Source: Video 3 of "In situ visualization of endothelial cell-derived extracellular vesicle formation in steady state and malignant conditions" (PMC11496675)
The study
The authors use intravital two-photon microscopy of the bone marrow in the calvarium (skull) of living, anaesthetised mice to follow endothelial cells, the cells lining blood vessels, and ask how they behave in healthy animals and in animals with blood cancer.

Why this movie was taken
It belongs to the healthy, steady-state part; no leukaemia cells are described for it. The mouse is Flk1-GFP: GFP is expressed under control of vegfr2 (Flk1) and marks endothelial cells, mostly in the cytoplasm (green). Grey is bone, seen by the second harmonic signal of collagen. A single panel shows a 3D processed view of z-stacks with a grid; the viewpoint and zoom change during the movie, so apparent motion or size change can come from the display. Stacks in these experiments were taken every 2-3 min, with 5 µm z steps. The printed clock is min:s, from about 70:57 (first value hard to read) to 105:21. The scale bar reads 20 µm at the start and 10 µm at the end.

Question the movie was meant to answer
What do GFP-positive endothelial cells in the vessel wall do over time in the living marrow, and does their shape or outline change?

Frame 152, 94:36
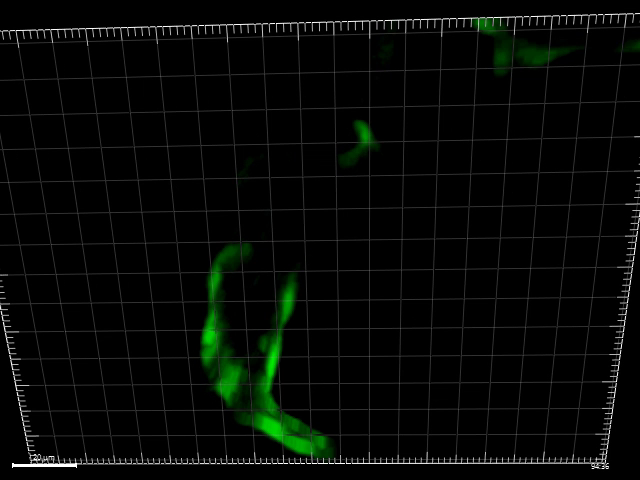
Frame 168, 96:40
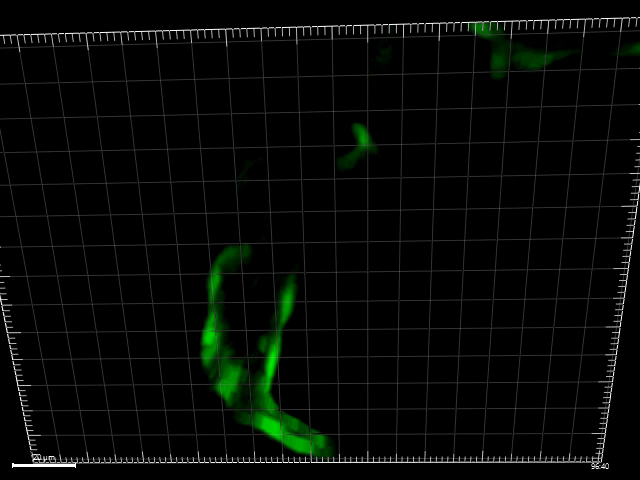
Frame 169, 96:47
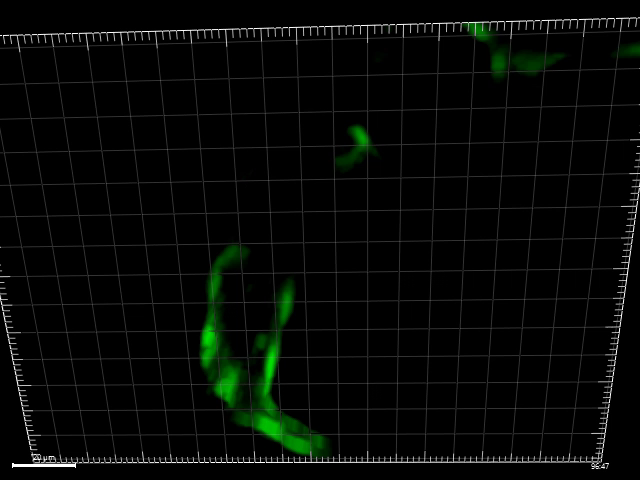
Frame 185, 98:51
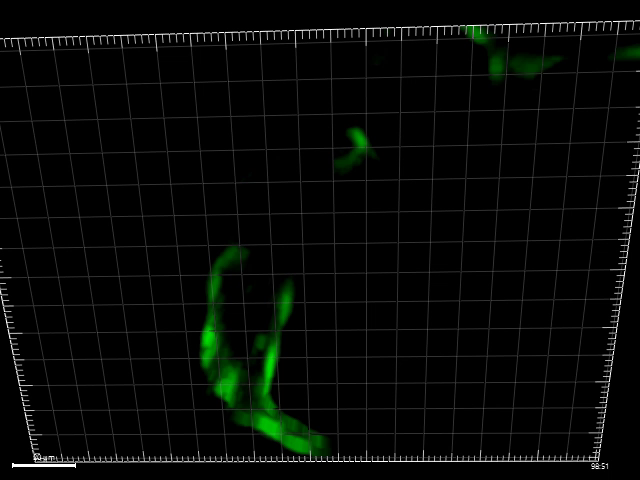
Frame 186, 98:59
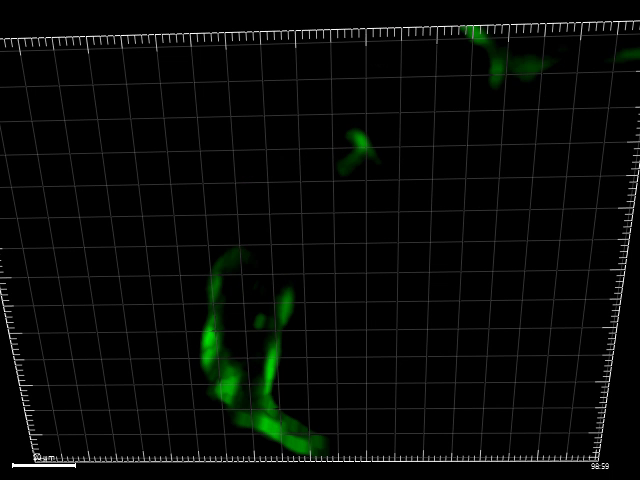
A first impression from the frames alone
A wall-attached knob is replaced by a separate cytoplasm-filled body in the lumen. A GFP-positive knob is present in two successive stacks (94:36, 96:47) and gains a dark cleft at its base. At 98:59 it is gone, and a compact body about 3 µm wide lies in the lumen 6-7 µm farther along. The limbs and stem stay in place, so a view shift does not explain it. Cytoplasmic GFP means the body carries endothelial cytoplasm, if it came from the knob. Shedding of such a large parcel by an intact healthy wall is unusual. The notes say the authors label the same site as a bleb and then a vesicle, so the event itself is already described. Scission is not sampled, and knob and body are linked only by timing and proximity.

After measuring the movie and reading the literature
Vessel-wall knob, then a body beside the wall
At one site in a living mouse's skull marrow, a knob on the vessel wall is followed about two minutes later by a small round body a few micrometres away, which the authors already publish as vesicle shedding; detachment itself was not sampled, and a body is still seen beside the wall 13 minutes later.

What could not be tested comes first. The moment of separation falls between two stacks, the view holds in effect one optical section, displayed brightness cannot be used to balance GFP, and no flow marker is present. Everything below concerns one event at one site.

In living skull marrow an endothelial wall carries a GFP-filled knob facing the lumen. One time point later it is missing, and a compact body lies beside the wall. The knob measures 3.8-4.4 um, the body 3.6 um, about 6.6 um away. Stacks are about two minutes apart and each is repeated over many frames. The body also appears in Video 2, a maximum projection of the same session, with no in-plane tissue jump. The knob's loss is not confirmed there, because the projection does not resolve it from the limb.

Several measurements go against a simple shedding story. Turned sideways, every structure becomes a straight prism, so freedom in depth is not shown. A similar knob at 81:18 fades with no visible body, so 1 of 2 knob episodes is followed by one. Signal between body and wall stays above background (14 against 0), which may be blur or a tether. Arch and stem fade while the body brightens 2.3-fold and a second body appears, as a depth change could give. A weak peak lay near the body's place in Video 2 at 92.45 min.

Video 2 adds persistence. A compact spot is seen beside the wall in 7 of 7 time points from 98.90 to 111.80 min, then a spur on the wall until about 127 min. If this is one body, it was not swept away. Adhesion, a stalk and stagnant flow are all untested.

I favour a bleb that pinched off, or nearly did, and stayed near the wall (0.55). Depth change (0.25) and an unrelated lodging vesicle (0.15) remain open.

The source paper reports this event. Fig. 1g-i labels bleb and EV with an arrow between them, Video 2 labels both, and Fig. 1i-j plot diameter and rate. Supplementary Fig. 4 gives six further examples. Among three other formation movies I viewed one labelled bleb-then-body sequence closely (Video 5). The nearest other paper opened images endothelial EVs in zebrafish flow.

The finding is already published. What is left is a caution at one site: a knob can come and go without a body, and the body called released was still beside the wall 13 minutes later.

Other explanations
1) Depth drift or tilt swaps which part of the wall, or which body, is in the section: about 0.25. For: one section; arch and stem fade; SHG mean 27.1 to 22.2 and total vessel green 197 to 168 between 96.75 and 103.20 min in Video 2; body brightens 2.3-fold and a second body appears at 101:10; distal limb similarity drops to 0.785 at 101:10. Against: the body also appears in the projection; the projection shows the limb continuous where the 3D crop has a gap, so it probably holds more depth (inference); at 98:59 itself remote hook and limb are little changed (0.981, 0.972). 
2) The knob merges back and an unrelated vesicle or GFP-carrying blood cell lodges nearby: about 0.15. For: 81:18 knob lost without a body; second body at (290,260) without a seen source; the authors report GFP+ immune cells with EVs. Against: timing and proximity in 1 event only.
3) Apoptotic fragmentation: about 0.05. For: several bodies by 103-105 min. Against: the limb is still there at 174 min in Video 2; no death marker here.
4) Noise or compression: rejected; the body is in every stack from 98:59 and in two separately rendered movies of the session.

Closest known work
Nearest: PMC11496675 (opened): the same event, labelled and plotted as EV formation. Left as new: only the earlier knob without a body and the 13 min persistence, at 1 site. PMC8384253 (opened, passages): zebrafish endothelial EVs imaged moving in flow; membrane reporter; no bleb-to-body sequence in the passages read. PMC7603353 (not opened, abstract opening only): endothelial blebbing with Marcksl1 overexpression in vessels, reduced at lower flow; blebs rather than shed bodies. PMC12905855 (not opened, abstract opening only): review of large EVs and blebbisomes. PMC12494887 (opened): correction, unrelated to this event.

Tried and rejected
GFP conservation: unusable (display intensities, one section, 2.3-fold brightening). Bridge measurement: above background, but no blur control, so not used as evidence for a neck. Dating a depth jump from remote structures: none clear at 98:59 (hook 0.981), distal limb 0.785 at 101:10. Green minus red in Video 2: chroma blocks, replaced by green alone. Automatic spot detector in Video 2: failed, the limb edge sets the pre-event values (mean 58, max 76, versus 23.6 for the first body frame), so it gives no false-positive rate; body positions rest on images and local peaks. SHG registration excludes an in-plane jump but is weak for depth. Video 7 opened, not analysed.

